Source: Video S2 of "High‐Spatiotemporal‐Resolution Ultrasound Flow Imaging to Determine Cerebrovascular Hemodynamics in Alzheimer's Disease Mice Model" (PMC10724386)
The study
The authors develop a contrast-free 40 MHz ultrafast ultrasound method that maps blood flow speed and direction in the living mouse brain, and apply it to young wild-type, aged wild-type and 3xTg Alzheimer's model mice.

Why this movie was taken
It is the aged wild-type example (C57BL/6, 11 months, labelled "WT (11m)"), to be compared with similar movies of the other groups. The mouse is anaesthetised and imaged through a cranial window, in one plane at bregma -2.3 mm covering cortex and hippocampus. Grey is the B-mode ultrasound image. Coloured dots are computer-drawn particles, not cells: they are placed at random in the detected vessels and moved by the measured flow. Hue gives direction (colour wheel; green is left to right), saturation gives speed (wheel labelled 15 mm/s), and larger dots mean faster flow. Imaging was at 500 Hz, with data interpolated twofold in time; no clock is printed. Scale bar 0.5 mm.

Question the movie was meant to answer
How fast and in which directions does blood move in the vessels of this brain section, and does this vary between places or over time?

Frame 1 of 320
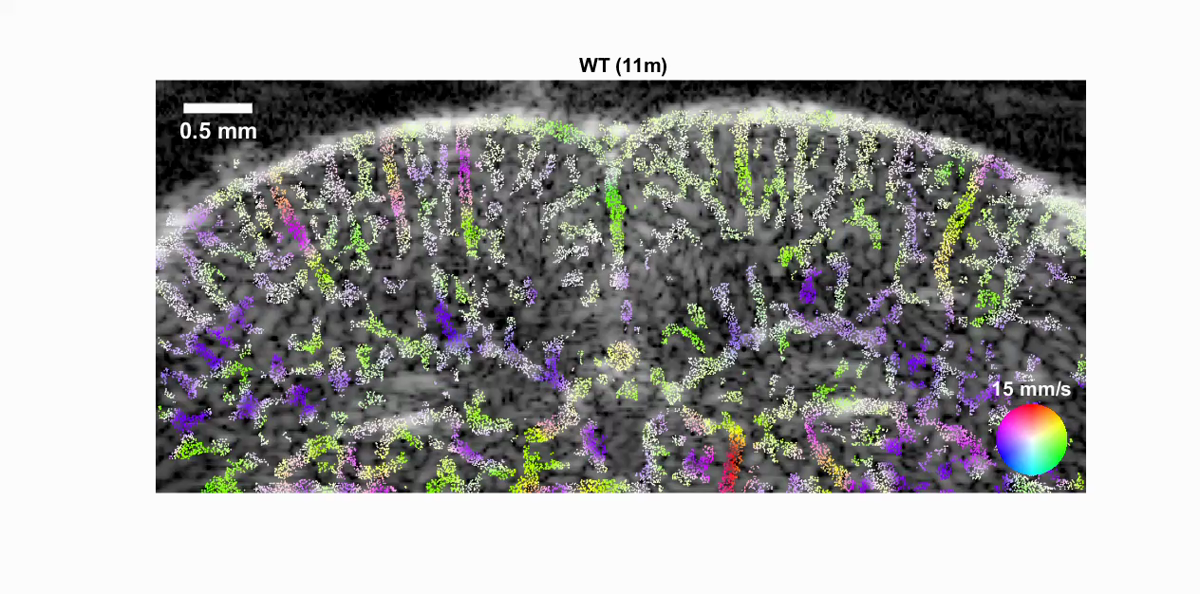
The living brain of an anaesthetised, aged wild-type mouse is being perfused across both hemispheres. Pial vessels on the cortical surface feed penetrating arterioles that carry blood down, and ascending venules bring it back. Deeper vessels supply and drain the hippocampus and the tissue below it. Red blood cells scatter the ultrasound, so their motion gives flow without injected contrast; the drawn particles display that measurement. The experiment asks how speed and direction differ between vessels, and whether flow pulses with the heartbeat, which under anaesthesia usually comes several times a second.

Blood already moves at quite different speeds. Most cortical penetrating vessels, lined up perpendicular to the surface, carry slow in-plane flow, shown by small, weakly saturated particles, while a few neighbours and the midline vessel run faster. Vessel detection thins below the cortex, probably around the white matter. Beneath this, oblique vessels slope toward the midline on both sides, probably the transverse hippocampal supply or drainage. Many deeper segments flow fast, in differing directions, as expected for larger trunks, though vessels crossing the plane would be underestimated.

Depth alone cannot separate arterioles from venules, and one frame cannot reveal pulsatility. This is the baseline.

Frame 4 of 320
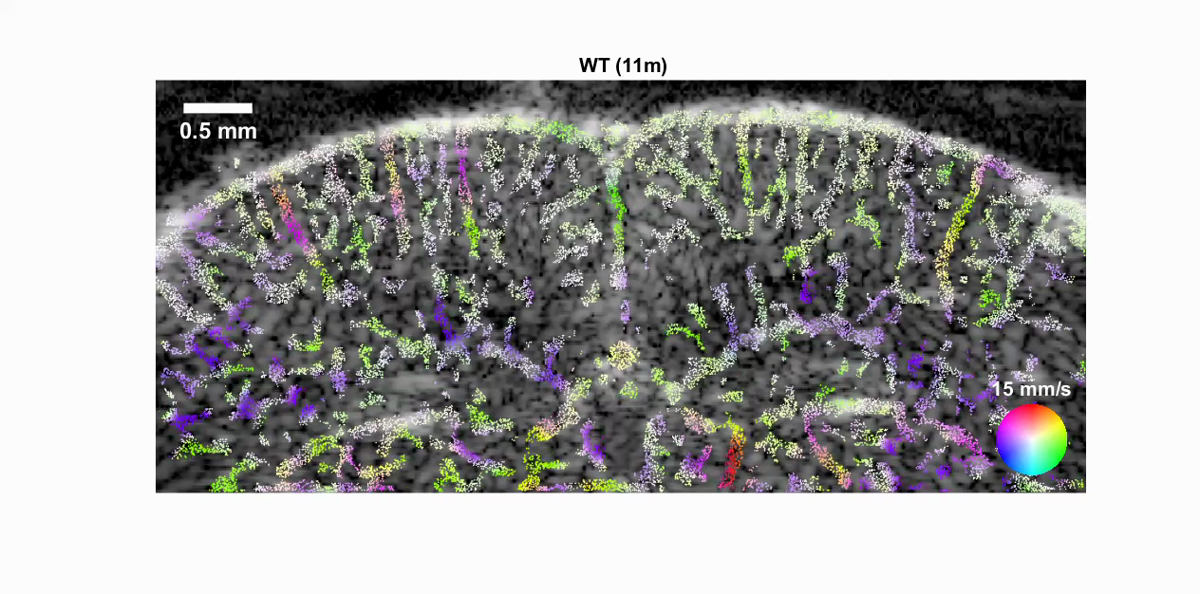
Blood keeps flowing along the same routes with no visible change in direction. The oblique cortical vessels, the midline vessel and the deep trunks keep their headings, and the slow penetrating vessels remain slow. Clocked companion movies from this study, of the same length, advance 1.25 ms per frame. At that rate about 4 ms has passed, blood at 15 mm/s would advance only about 55 µm, and the interval is a small fraction of a mouse heartbeat, so a steady flow pattern is expected.

The fastest segments, including the midline vessel and several deep lateral vessels, do look thinner and more sparsely filled: the midline vessel loses about a quarter of its particle area, slow cortical vessels only about 7-15%. The vessels themselves are unlikely to have constricted: smooth muscle acts over hundreds of milliseconds or longer. More likely, the drawn particles have been carried away from their random starting places, fastest where flow is fastest; the movies of the other mice thin out in the same way at their start. Direction and colour strength give no clear sign of a pulse yet.

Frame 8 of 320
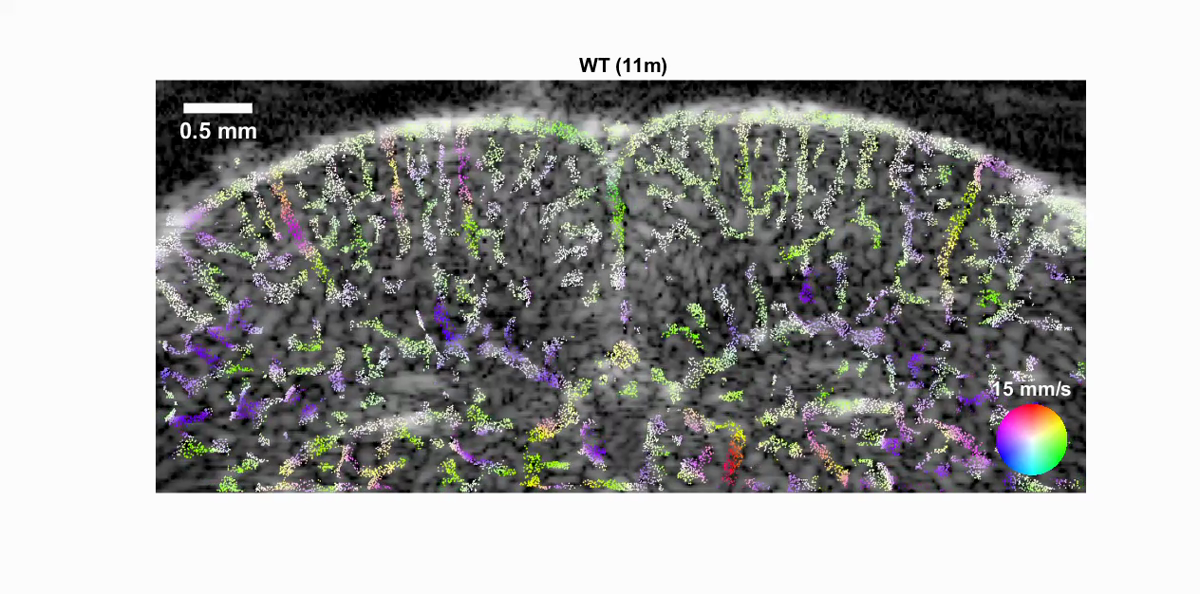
Blood keeps the same routes and broad headings over these four frames (about 5 ms), so most of the network has simply carried on flowing. Direction now helps where depth could not. The large oblique cortical vessel in one hemisphere, and the upper and middle part of its counterpart in the other, mostly carry blood up toward the pia. That makes them probable ascending venules, although the direction along the first changes abruptly at its deep end, perhaps where vessels overlap or the estimate fails.

Small local changes accumulate. One deep lateral segment pales and thins steadily, and a slender, slow stream becomes better defined beside a fast deep vessel. The first may be local slowing; the second probably reflects drawn particles lining up along the flow. Some fast cortical vessels look slightly paler, but neighbouring vessels do not clearly weaken together, so no shared heartbeat pulse is established.

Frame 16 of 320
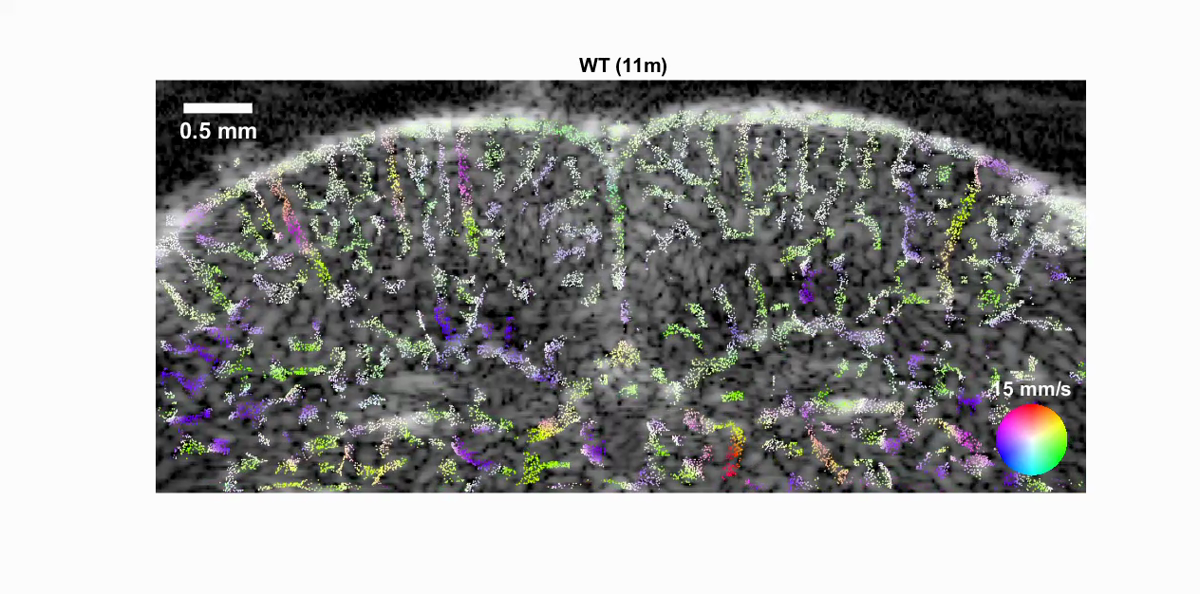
Measured flow weakens in part of the network, but this may not be blood slowing. The midline vessel and the pial flow leading into it lose colour strength together and progressively, and the upper midline flow turns slightly more downward; a slender penetrating vessel in the neighbouring cortex also fades. The large oblique vessels, the probable ascending venules, stay strongly coloured, although they pale slightly too.

About 10 ms has passed, far too fast for smooth muscle to change vessel calibre. A falling phase of the heartbeat pulse could explain it, but what fades is mainly the sideways part of the flow. The midline vessel reads almost entirely sideways, across its own axis, whereas the upward component in ascending vessels barely changes (about 1.5 to 1.3 mm/s in one hemisphere, 2.3 to 2.2 in the other). Movies of a young wild-type and a 3xTg mouse also pale in their first frames, and would hardly share this mouse's heartbeat phase, so a start-up effect of the processing probably contributes. Nothing here identifies the midline vessel as arterial.

Changes elsewhere are mixed. A lateral cortical vessel gains colour, one deep lateral segment continues to pale, and a horizontal segment deep in the same hemisphere becomes more continuous.

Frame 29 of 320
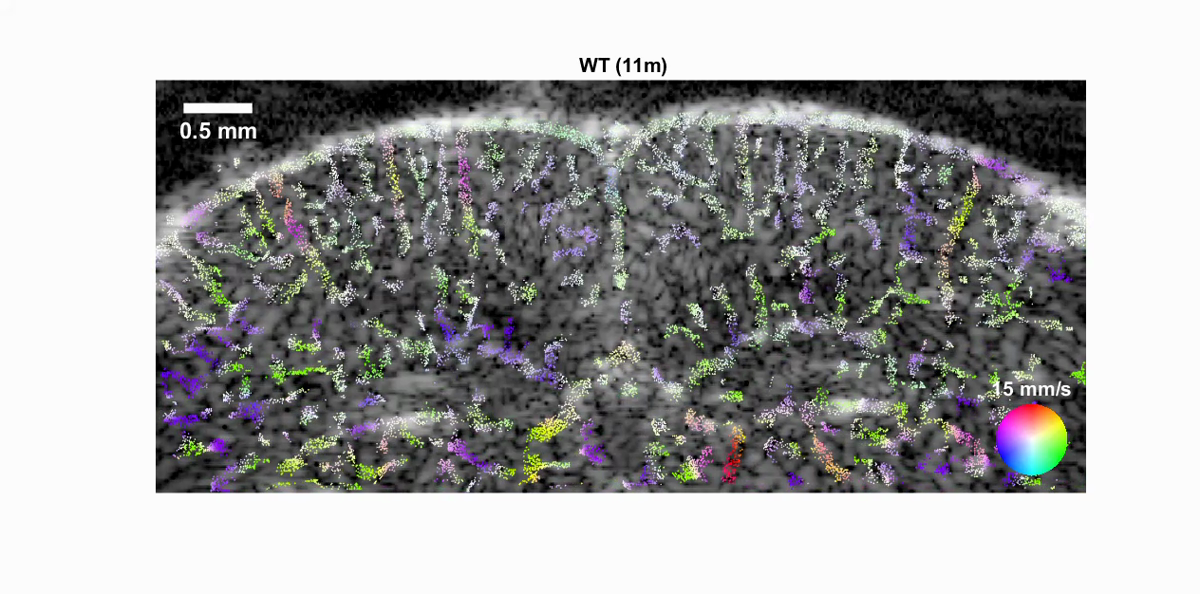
Measured flow now weakens in some of the larger cortical vessels, while many deep trunks hold or gain speed. The midline vessel continues to lose colour strength, and its upper flow points more steeply downward. The oblique vessels I called probable ascending venules also weaken: one pales progressively at its deep end, while the other fades mainly in its lower half, although both stay well coloured nearer the pia and both still carry blood upward.

About 16 ms has passed, compatible with the falling part of a heartbeat pulse, possibly reaching vessels with different delays. The network does not weaken uniformly, however. A lateral cortical vessel keeps gaining colour strength, deep lateral trunks stay fast, and average speed at and below the hippocampal level has begun to rise. The midline vessel's fading is almost all in the sideways reading, which cannot be flow along a vertical vessel. Near the midline, one deep segment turns more sideways and another more upward, perhaps because overlapping vessels contribute differently as speeds change. No cortical rebound is visible yet, so a cardiac cycle remains unproven.

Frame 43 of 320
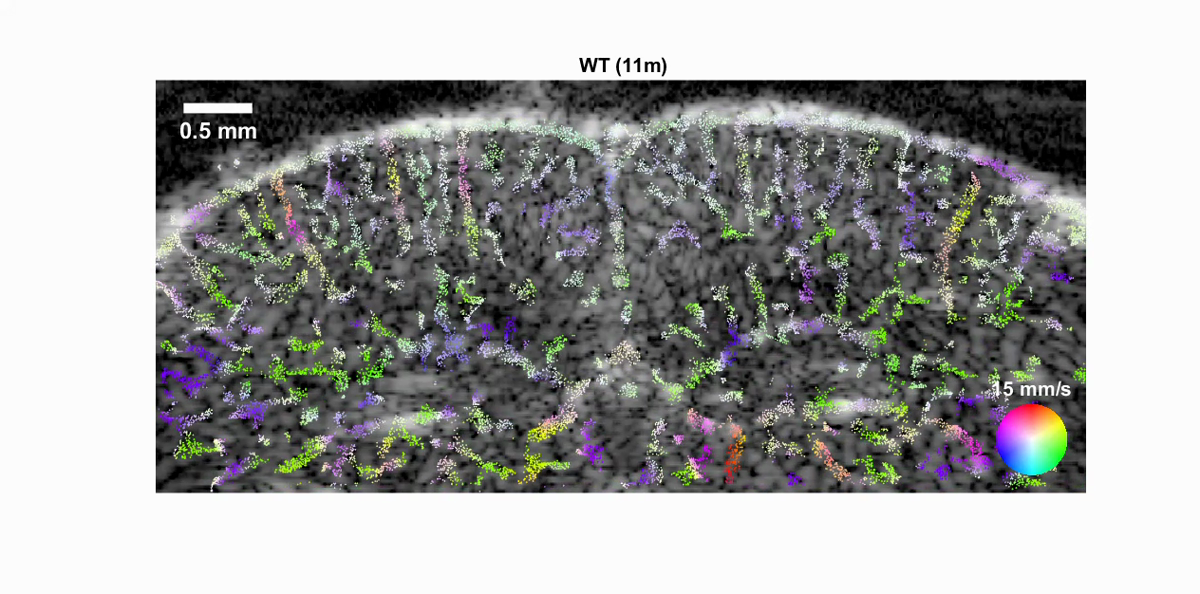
Measured flow at the hippocampal level speeds up and shifts rightward in both hemispheres, while the large cortical vessels hold steady. A deep leftward-flowing segment in one hemisphere steadily loses nearly all its colour strength, and leftward flow in the hippocampal region and at the lateral edge weakens too. Several rightward segments at similar depth strengthen and become more continuous on both sides; average hippocampal-level speed rises from about 4.5 to 5.2 mm/s in this hemisphere and from 3.6 to 5.2 in the other. One oblique segment in the second hemisphere instead strengthens leftward.

About 18 ms has passed, so a pulse wave arriving at these vessels is possible. However, almost all the change is in the sideways component, so true redistribution of blood between vessels is not shown; estimation error or overlap could also contribute.

The large oblique vessels largely hold their colour, so their slowing has stalled, while a neighbouring cortical riser keeps paling. The upper midline vessel regains some colour, but its heading swings from downward to down-and-left. Blood in a vertical vessel cannot really turn that way, so this is not yet a convincing rebound.

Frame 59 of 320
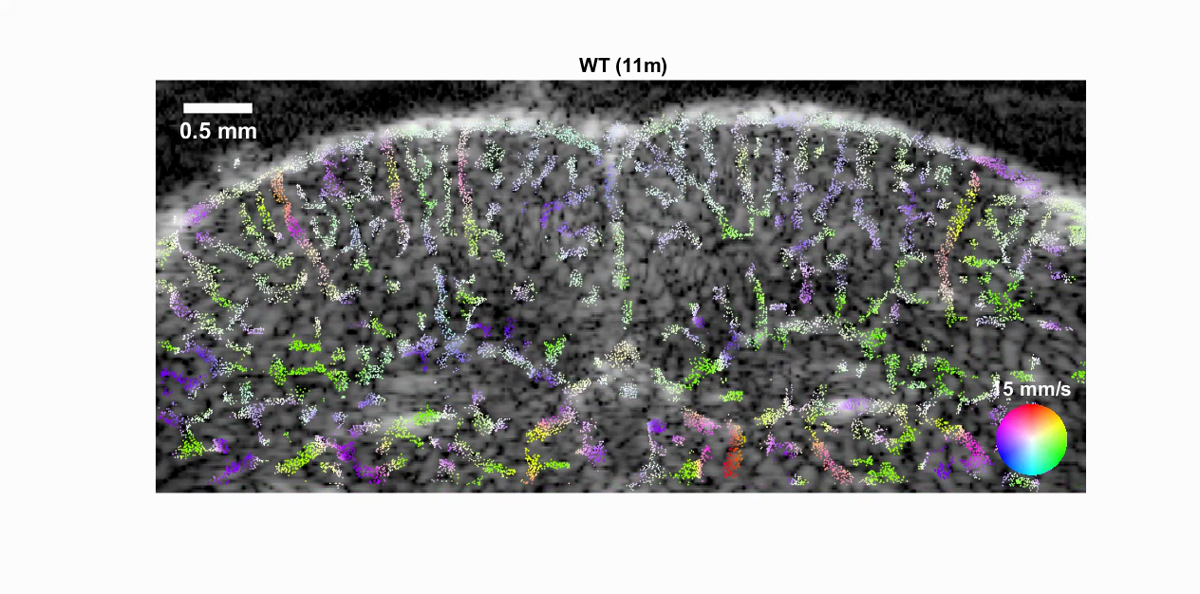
Leftward flow in and around the hippocampal region of one hemisphere keeps weakening, while the large cortical vessels hold steady. An oblique segment sloping toward the midline loses colour strength step by step. The horizontal vessel it meets pales from leftward to nearly neutral along its middle, while its lateral end and the patches below it read rightward, and a deep lateral leftward segment almost disappears. About 20 ms has passed. True reversal is unlikely; more probably, slow in-plane flow has fallen near zero, where overlapping vessels or small errors in the sideways estimate can tip the measured direction.

A uniform sideways movement of the brain is not enough to explain this, because a deep leftward cluster strengthens in the opposite hemisphere. Different pulse delays remain possible, but so does local estimation error.

The two probable ascending venules keep strong colour and an upward heading. The upper midline vessel keeps its moderate colour and its doubtful down-and-left heading, so it neither continues to recover nor fades again. A heartbeat cycle remains unproven.

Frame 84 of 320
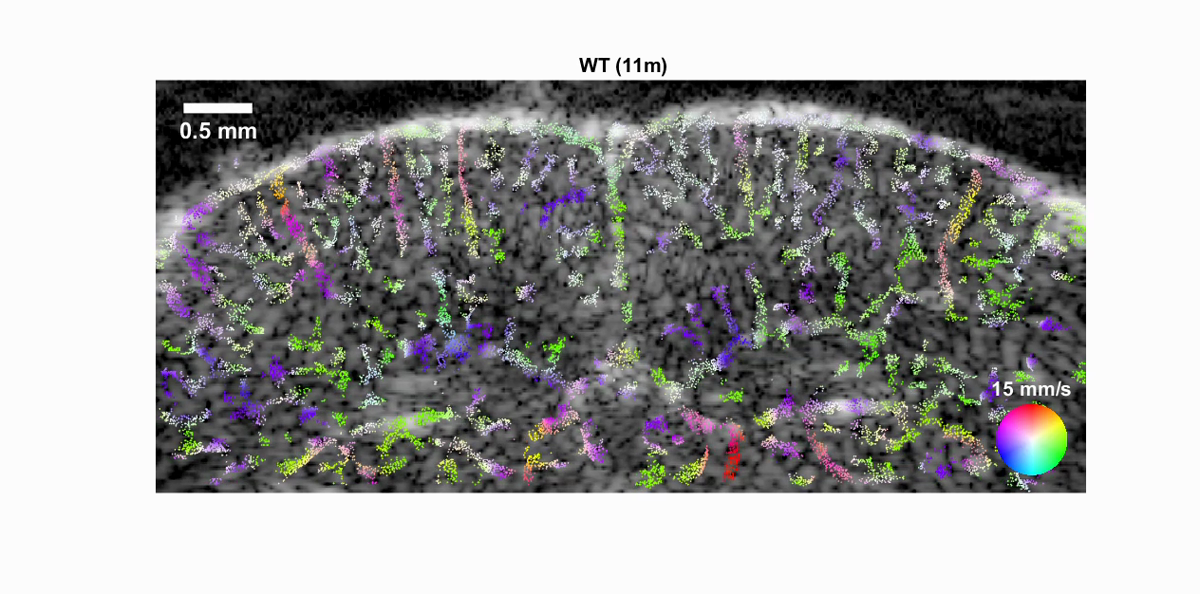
Flow is now picking up again in several regions, the first broad rebound after the earlier slowing. It begins around the middle of the interval and builds over about ten frames. The upward component in ascending vessels rises on both sides (about 1.4 to 2.3 mm/s in the first hemisphere, 2.8 to 3.5 in the second), so blood really seems to drain faster toward the pia. The lower half of one large oblique vessel regains strong up-and-outward flow, a nearby lateral cortical vessel strengthens, and leftward flow in the hippocampal region grows in both hemispheres. The midline vessel and adjoining pial flow also recover, though the midline heading swings from down-and-left to rightward, so its direction estimate remains doubtful.

The rebound comes within about 105 ms of the start, compatible with the rising phase of a heartbeat pulse. One rise does not prove a repeating cycle, and the young wild-type movie also speeds up early, so a processing start-up cannot be excluded. A deep lateral rightward segment fragments while leftward flow appears beside it, and a deep leftward curve pales; overlapping vessels may contribute.

The oblique vessel's recovery weakens my suggestion of steadier venous outflow: it remains a probable venule, but its measured flow fluctuates too.

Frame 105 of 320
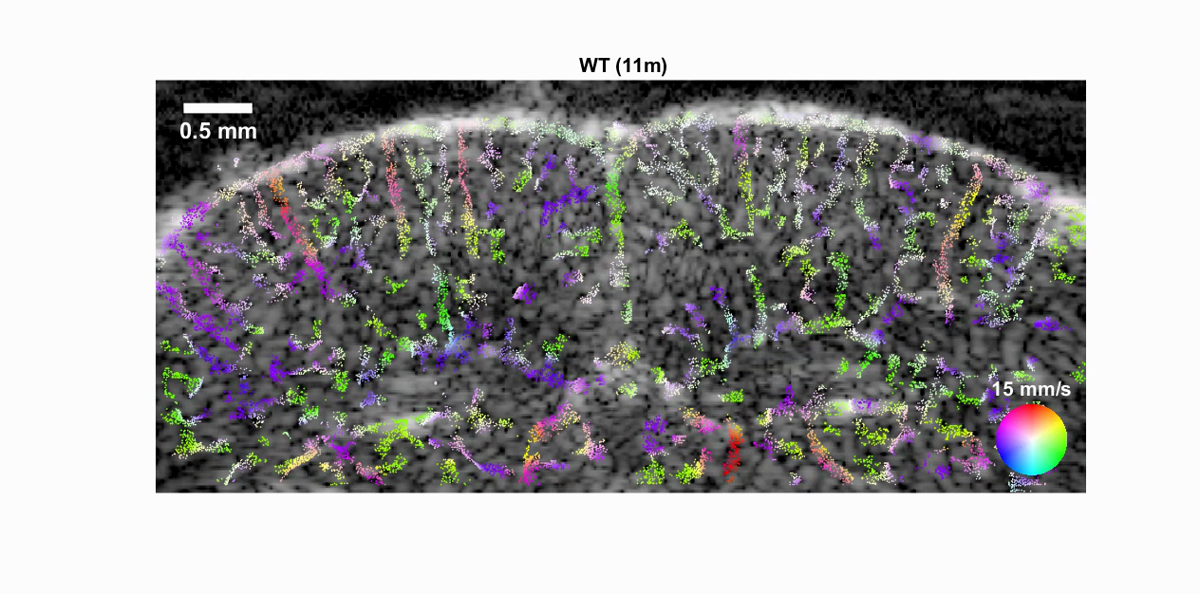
Flow keeps speeding up through most of the network, with one region lagging. Average cortical speed climbs from about 3.7 to 4.8 mm/s in the first hemisphere and from 3.3 to 3.8 in the second, and the upward component in ascending vessels rises on both sides, so the rebound is still spreading. In the first hemisphere, the lateral cortical vessel that had been gaining speed fills into a nearly continuous stream carrying blood up and outward toward the pia, which makes it a plausible ascending venule. The oblique hippocampal segment on the same side, which had faded earlier, regains flow away from the midline.

The exception is the opposite hippocampus, where leftward flow weakens and breaks up again after about ten frames and several lateral rightward segments pale. Over about 26 ms, different pulse delays are possible, but so is error in the sideways estimate, which carries nearly all of this local change.

A vertical vessel above the recovering hippocampal flow also strengthens. Its nearly sideways reading cannot follow its axis, so overlap or error probably biases it, but its vertical component is consistently downward, as in a vessel supplying the hippocampus. The large oblique venules stay strong.

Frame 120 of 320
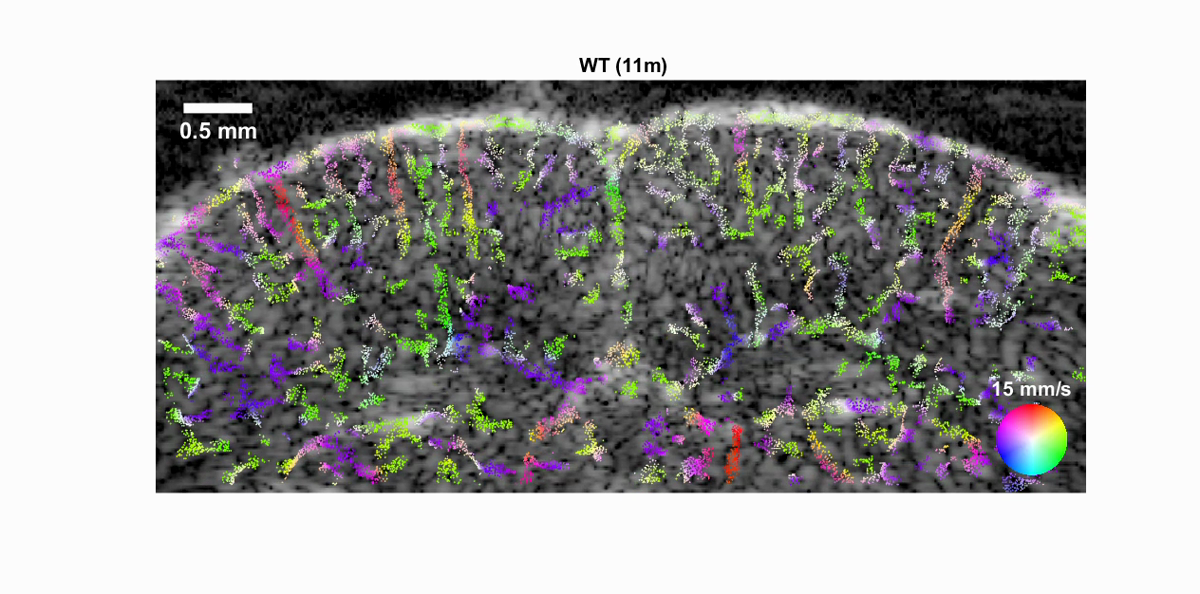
A network-wide acceleration is now obvious, strongest in the cortex. Average cortical speed rises from about 4.8 to 6.4 mm/s in the first hemisphere and from 3.8 to 4.7 in the second, and ascending vessels carry blood upward about twice as fast as before the rebound. The first hemisphere's large oblique venule flows faster near the pia, and slender penetrating vessels beside it fill with stronger flow. The second hemisphere's oblique hippocampal segment, broken up at the last note, refills within about ten frames into a faster stream running down and toward the midline.

Not all vessels follow: a neighbouring vertical vessel and the medial part of the horizontal one pale, and the first hemisphere's lateral stream fragments and turns more upward. The middle of the large oblique venule swings up and toward the midline, off its own axis, and a penetrating vessel and pial segments near it gain rightward flow. Blood cannot cross a penetrating vessel sideways, so error in the sideways component probably adds to true flow here. The upper midline vessel turns back toward downward.

About 150 ms has passed, roughly one anaesthetised mouse heartbeat. The shared rise fits a pulse, but a single rise is not a rhythm.

